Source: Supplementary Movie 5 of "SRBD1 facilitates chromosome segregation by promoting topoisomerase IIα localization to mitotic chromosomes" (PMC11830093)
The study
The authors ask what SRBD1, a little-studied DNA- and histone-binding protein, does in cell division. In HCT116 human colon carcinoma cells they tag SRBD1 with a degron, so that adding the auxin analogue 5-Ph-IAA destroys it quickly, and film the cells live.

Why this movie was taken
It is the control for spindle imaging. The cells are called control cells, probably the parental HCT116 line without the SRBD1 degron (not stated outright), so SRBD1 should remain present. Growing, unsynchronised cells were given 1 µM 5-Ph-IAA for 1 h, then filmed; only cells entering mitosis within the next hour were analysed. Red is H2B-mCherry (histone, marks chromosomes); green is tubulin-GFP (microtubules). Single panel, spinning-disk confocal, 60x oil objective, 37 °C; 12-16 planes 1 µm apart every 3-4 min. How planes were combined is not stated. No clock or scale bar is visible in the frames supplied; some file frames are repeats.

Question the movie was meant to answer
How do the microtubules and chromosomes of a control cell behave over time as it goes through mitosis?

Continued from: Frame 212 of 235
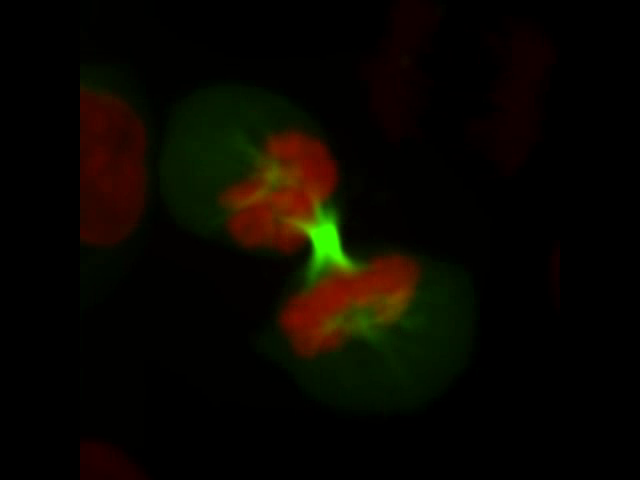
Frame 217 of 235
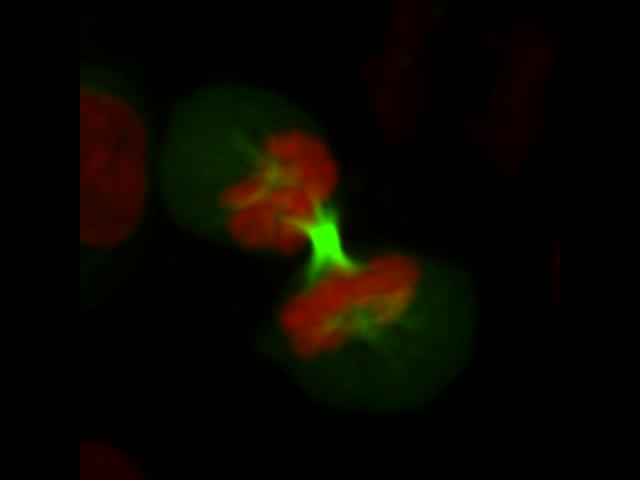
The cell shows no visible change and remains in telophase. The intercellular bridge, both chromatin masses and even the individual microtubule rays match the previous frame, so this is most likely the same recorded time point again, not a pause before abscission.

The held view does refine two earlier points. The chromatin is not uniformly rounded: one daughter's H2B-mCherry remains divided into lobes around its centrosome, with microtubules lying in the clefts, while the other forms a bent bar cupping its pole. Sister chromosomes pulled toward a single pole commonly leave such hollows, and the two daughters probably look different because they are tilted differently. The envelope may be re-forming over these lobes, but it is unlabelled.

The bridge's tubulin is one solid, probably saturated block without the narrow dark gap that often marks a mature midbody, where dense protein keeps antibodies out but also dims tubulin-GFP in some cells. The midbody is therefore probably still compacting, although saturation could hide a gap.

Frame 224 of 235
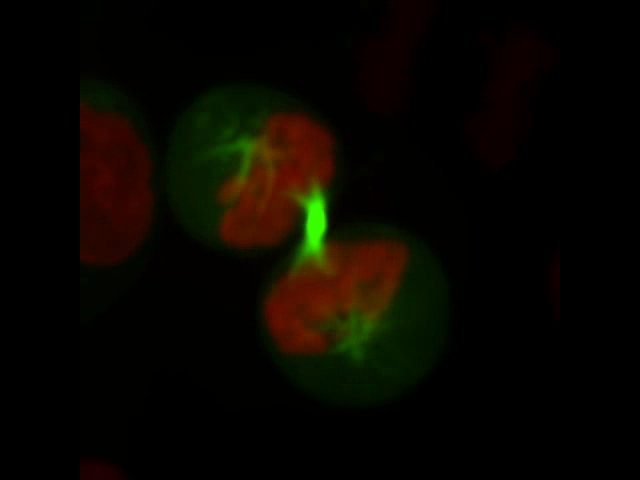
The daughters are rebuilding interphase nuclei and microtubule arrays while the bridge between them compacts. Over two recorded steps, the bridge's tubulin core narrowed to a slim spindle shape and its splayed roots drew together, as expected if the contractile ring is closing the last of the furrow and PRC1 and centralspindlin are bundling the midzone into a midbody. The core remains solid and continuous, so neither a mature midbody gap nor abscission is shown.

Both chromatin masses are swelling and softening. In one daughter the separate lobes have largely merged, with microtubules still in the remaining clefts; in the other the bent bar broadened, mainly in the second step, into a kidney-shaped, mottled nucleus. Decondensation and nuclear import through a re-forming envelope probably drive this.

Sharper, longer microtubule bundles now radiate from one centrosome, and a compact aster sits in the other nucleus's hollow, so cytoplasmic arrays are regrowing. Both daughters have rounded up but not yet respread. No H2B-mCherry thread is visible alongside the narrower bridge, which further favours clean separation.

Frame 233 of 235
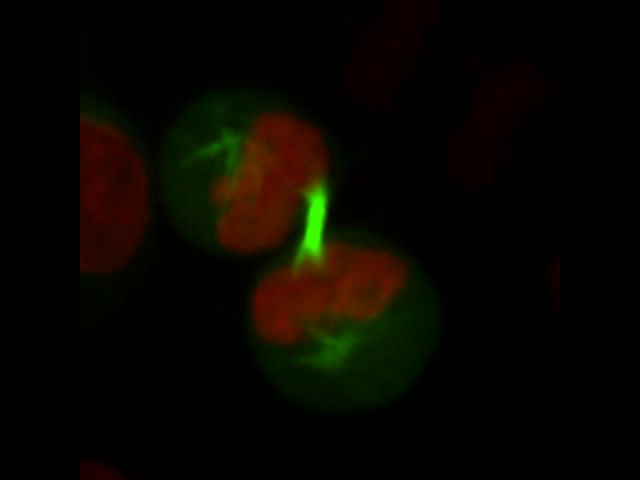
The daughters are in late telophase, consolidating their bridge as their centrosomes disengage from the nuclei. In the single recorded step here, the bridge's tubulin bundle lost its central bulge and became a thinner, slightly longer, nearly parallel-sided rod. Final furrow constriction and PRC1-centralspindlin bundling probably compact it. The daughters did not move apart, so sliding by KIF4A, compaction of its splayed ends or a change in tilt would better explain its greater length. It remains continuous, with no resolved midbody gap, so abscission is not shown.

One daughter's aster moved out of the nuclear hollow into the cytoplasm, and the other's microtubules now lie mostly beside its nucleus rather than in clefts, which have largely filled. Chromatin expansion and envelope sealing probably close these spaces, although cell rotation could also shift the view. H2B-mCherry looks more even, but both nuclei remain lobed and both cells rounded, so the return to interphase is incomplete. No chromatin thread or detached H2B fragment is visible, consistent with clean segregation in this control.

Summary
This HCT116 cell turned a centrosomal microtubule array into a bipolar spindle, divided its chromosomes and began rebuilding two interphase cells. Each recorded time point fills six file frames, so six frames are about 3-4 minutes.

From frames 1 to 49 the cell was in interphase, probably G2. By 61 its centrosomes had separated along the nucleus. Chromatin condensed and the centrosomes brightened by 73. By 80 microtubules had infolded the nucleus, tubulin had begun to appear among the chromatin and the centrosomes had come closer again. The envelope broke down and the cell rounded between 85 and 92.

Chromosomes formed a rosette around a short spindle (98-109). The spindle elongated (110-140), probably through Eg5, while chromosomes congressed, and it had rotated and centred by 169.

Sisters separated between 169 and 200, when furrowing had also begun. The furrow squeezed the midzone into a bridge by 212, which thinned by 233 as nuclei re-formed and asters moved away from them. Abscission was not seen.

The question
The movie answers clearly for one cell's sequence and roughly for timing: about 45-65 minutes from envelope breakdown to sister separation. Microtubules went from two perinuclear asters (61) to a compact ring-like spindle (98), a focused bipolar spindle (110-169), a midzone (200) and a bridge (233). Chromosomes condensed (73-80), formed a radial rosette (98), gathered into a belt (169) and segregated (200), with no persistent bridge or lagging chromosome seen. In anaphase the poles moved about 30% apart, so kinetochore-fibre shortening probably gave most, but not all, of the chromosome travel.

A thin metaphase plate was never seen; the narrowest belt came one step before sisters began to part, and tilt may have broadened it. Kinetochores and SRBD1 are unlabelled, so attachment and SRBD1's presence are assumed, and one control cell cannot show SRBD1's role.

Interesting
1. The centrosomes separated, came back together by about 30% of their greatest spacing before envelope breakdown (67-80), then moved to nearly twice the breakdown spacing in prometaphase (92-126). In other human cells, forces needing microtubules and actin oppose Eg5 before breakdown, and separation can finish in either phase (PMC7262599). The same balance may act here, or the infolding nucleus may carry the centrosomes inward. Confidence is moderate, because tilt shortens apparent distance. Tracking centrin-labelled poles in 3D, with timed Eg5 or actin inhibition, would test it.

2. The nucleus notched repeatedly beside the centrosomes (61, 74, 80), and tubulin rose among the chromatin as the last notch deepened. BICD2 brings dynein to nuclear pores in G2 (PMC2850381), so such pulling may weaken the envelope there. The notches are clear; their cause and the early leak are uncertain. Lamin and nuclear-import reporters, with BICD2 depletion or low nocodazole, would show whether notch sites open first and whether these forces are needed.

3. The late bridge lay to one side of the line joining the daughters and slanted across it (233). The furrow had drawn in about equally on both sides (200) and the gathered midzone was near the line at 206; the offset grew as the daughters drew closer. That favours daughters rotating around the bridge over uneven furrowing, though depth was not seen. Imaging anillin or myosin II in 3D would separate these.

